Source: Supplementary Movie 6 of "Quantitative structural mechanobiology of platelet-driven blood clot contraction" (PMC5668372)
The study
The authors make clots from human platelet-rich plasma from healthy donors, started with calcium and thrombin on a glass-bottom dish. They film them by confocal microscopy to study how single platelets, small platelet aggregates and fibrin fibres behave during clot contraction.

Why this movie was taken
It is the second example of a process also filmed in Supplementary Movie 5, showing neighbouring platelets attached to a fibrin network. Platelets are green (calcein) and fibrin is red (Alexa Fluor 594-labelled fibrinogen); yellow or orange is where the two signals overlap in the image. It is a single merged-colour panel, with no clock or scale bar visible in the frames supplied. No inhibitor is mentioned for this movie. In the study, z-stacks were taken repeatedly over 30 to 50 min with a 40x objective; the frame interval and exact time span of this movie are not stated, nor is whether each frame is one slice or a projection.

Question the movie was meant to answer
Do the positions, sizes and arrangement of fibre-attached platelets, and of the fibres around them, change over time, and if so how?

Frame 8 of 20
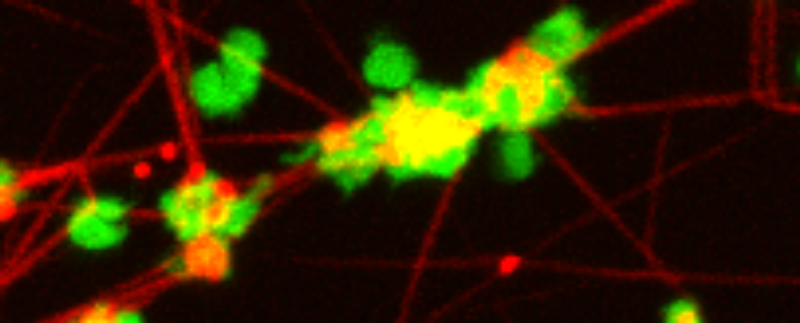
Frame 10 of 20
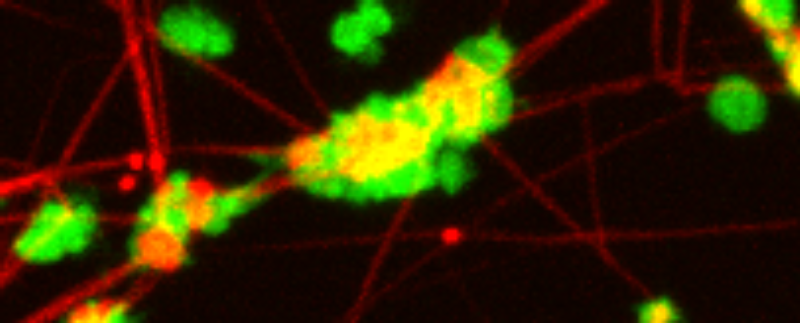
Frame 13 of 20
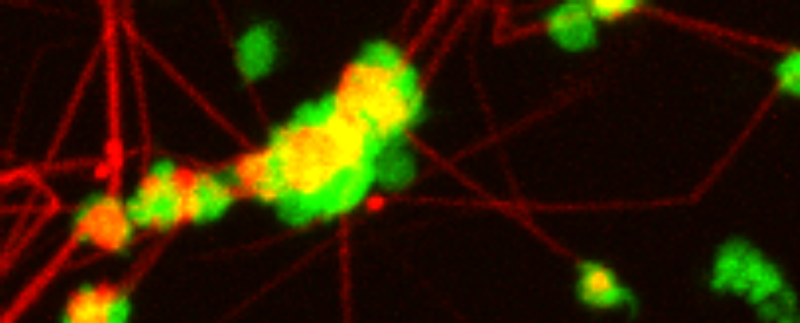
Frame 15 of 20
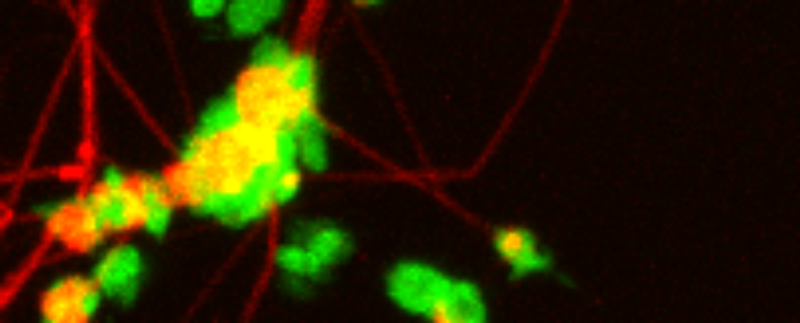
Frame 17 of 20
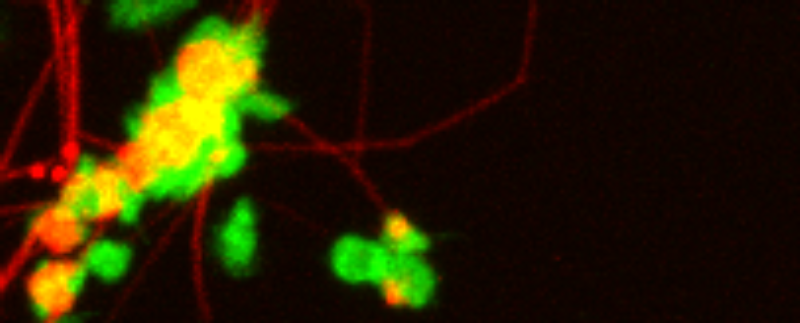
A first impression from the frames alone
Fibre whips, then the chain and its fibre corner jump inward in one step. Seen: the limb is straight at 13, curled back with a comb-like smear at 14, and straight again by 15. Between 14 and 15 the fibre's corner moves inward roughly three times as far as the central aggregate, the largest fibre displacement in the movie. Established: stretched fibrin stores elastic energy and recoils when freed. Inference: an off-field anchor failed, and part of the fastest shortening is release of opposing load rather than stronger platelet pulling. The renewed straightness suggests the fibre was caught again or stayed held elsewhere. If so, clot contraction can advance in load-release steps.

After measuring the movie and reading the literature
Fibre whip is real; load-release step not shown
In a shrinking blood clot one loose fibrin strand flops over while nearby platelets appear to jump inward, but the strand already looked slack, its "moving corner" is really two different bends, and the jump may reflect uneven filming times at the fast-moving edge of the clot.

What the claim most needs, raw frame times, a wider field and a cut-fibre test, cannot be had from these files. The cause of the inward jump therefore stays untested.

When platelets contract a clot they reel in fibrin, and a tethered strand that snapped could let the mass lurch forward. The first reader saw such an event at frames 13 to 15.

The whip is real, for one fibre in one movie. A limb that is straight in frame 13 is doubled back in 14, with a striped smear, and straight again in 15. The mass then makes the largest of its 19 steps: 58 px for the central aggregate (otherwise at most 31) and 72 px for the upper one (otherwise at most 39). The far-left mesh does not share it, so this is not a stage jump.

The corner was most likely misidentified. A kink lies 168-183 px beyond the fibre crossing in 7 of 8 frames from 13 to 20, missing only in 15. The corner seen in 15 sits at 41 px and stays near there in 6 of 6 frames. The outer arm swung; one corner was not pulled in.

The fibre is a poor candidate for the opposing load. It was bowed in frame 12 and bent about 50 degrees in 13, with no visible branch. The mass did not clearly speed up in 13->14, when the limb came loose. Thick upper bundles stay attached, and the small tethered platelet keeps moving fast for two more intervals.

Movie 5 also has its largest step at 14->15, so 2 of 2 close-up clustering movies agree. Fig. 3a labels what I match by eye as its frames 5, 12 and 15 as 0, 420 and 780 s. The first pair fits 60 s per frame; the second takes twice the expected time. Missing stacks are a simple reading. Several measurements oppose it: in Movie 6 a 240 s interval would make both aggregates slower than in neighbouring intervals, its far-left mesh shows no larger step, background fading shows no break, and the printed times may be wrong. I give it 55%.

The paper already reports faster inward motion at clot margins, peaking as the edge passes. That probably underlies the motion, with or without uneven timing. What is left as new is one slack fibre flopping. Release of load by another, unseen tether remains possible (30% as a cause of this step) but was not observed.

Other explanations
1. This fibre's anchor failed under load and its recoil released the chain (first reader), 10%. For: the limb looks free at 14 and the largest step follows. Against: the fibre was bowed and kinked beforehand; the mass step at 13->14, when the limb came loose, was ordinary (28 px, against 24 before); thick upper-right bundles still hold the mass afterwards. If a gap hides the true order of events, the timing argument weakens both ways.
2. Another, unseen tether or the clot margin yielded in a continuous acquisition, 30%. For: graded motion with a nearly unchanged far-left mesh; the clump and vertex move first; the axis between the two aggregates turns from 46 to 59 degrees at 14->15 and 66 at 16. Against: Fig. 3a timing; no failing tether is seen.
3. Stage or focus jump as the main cause, under 5%: the left mesh does not share the displacement.
4. The smear at 14 is scan or z-projection of a moving fibre, 85%; compatible with all of the above. 1 other fibre in frame 13 has a similar fan. Whether frames are projections is unstated.
5. The fibre was "caught again", 25%: it leaves the field, so an outside hold cannot be excluded, but stiff creased fibre would also look straight.

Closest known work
Nearest opened: PMC5668372 (source). Same: fibre kinking, clustering, and a rise in inward speed when the clot edge passes. Left as new: only the description of one slack fibre flopping while keeping its kink; no load-release event is established.
PMC10449797 (opened by keyword search): model of filopodia that pull, detach and re-attach; fibre recoil did not come up in the passages returned.
PMC12520524 (not opened, abstract opening only): fibrin fatigue cracks advance by rupture of stress-localised fibres under cyclic load; not platelet-driven contraction.
Searches for recoil, rupture or slack fibres in contracting clots gave nothing closer.

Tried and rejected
Tracking the "corner" as one point: rejected by the arc-length kink map, with the caveat that the old kink is undetected in frame 15. Stage jump: rejected by the grid displacement gradient. Template tracking of the off-field clump (score 0.41), the zigzag vertex (0.46 on one seed) and Movie 5's right mass at 14->15 (0.34) was unreliable. Movie 3 grid tracking was noise-dominated and Movie 7 steps were 0-2 px at that zoom; neither was used. A bleaching or brightness step was looked for: the red background fell gradually, with no break at 14->15, so it gives no independent sign of a gap. A first script failed on an import.

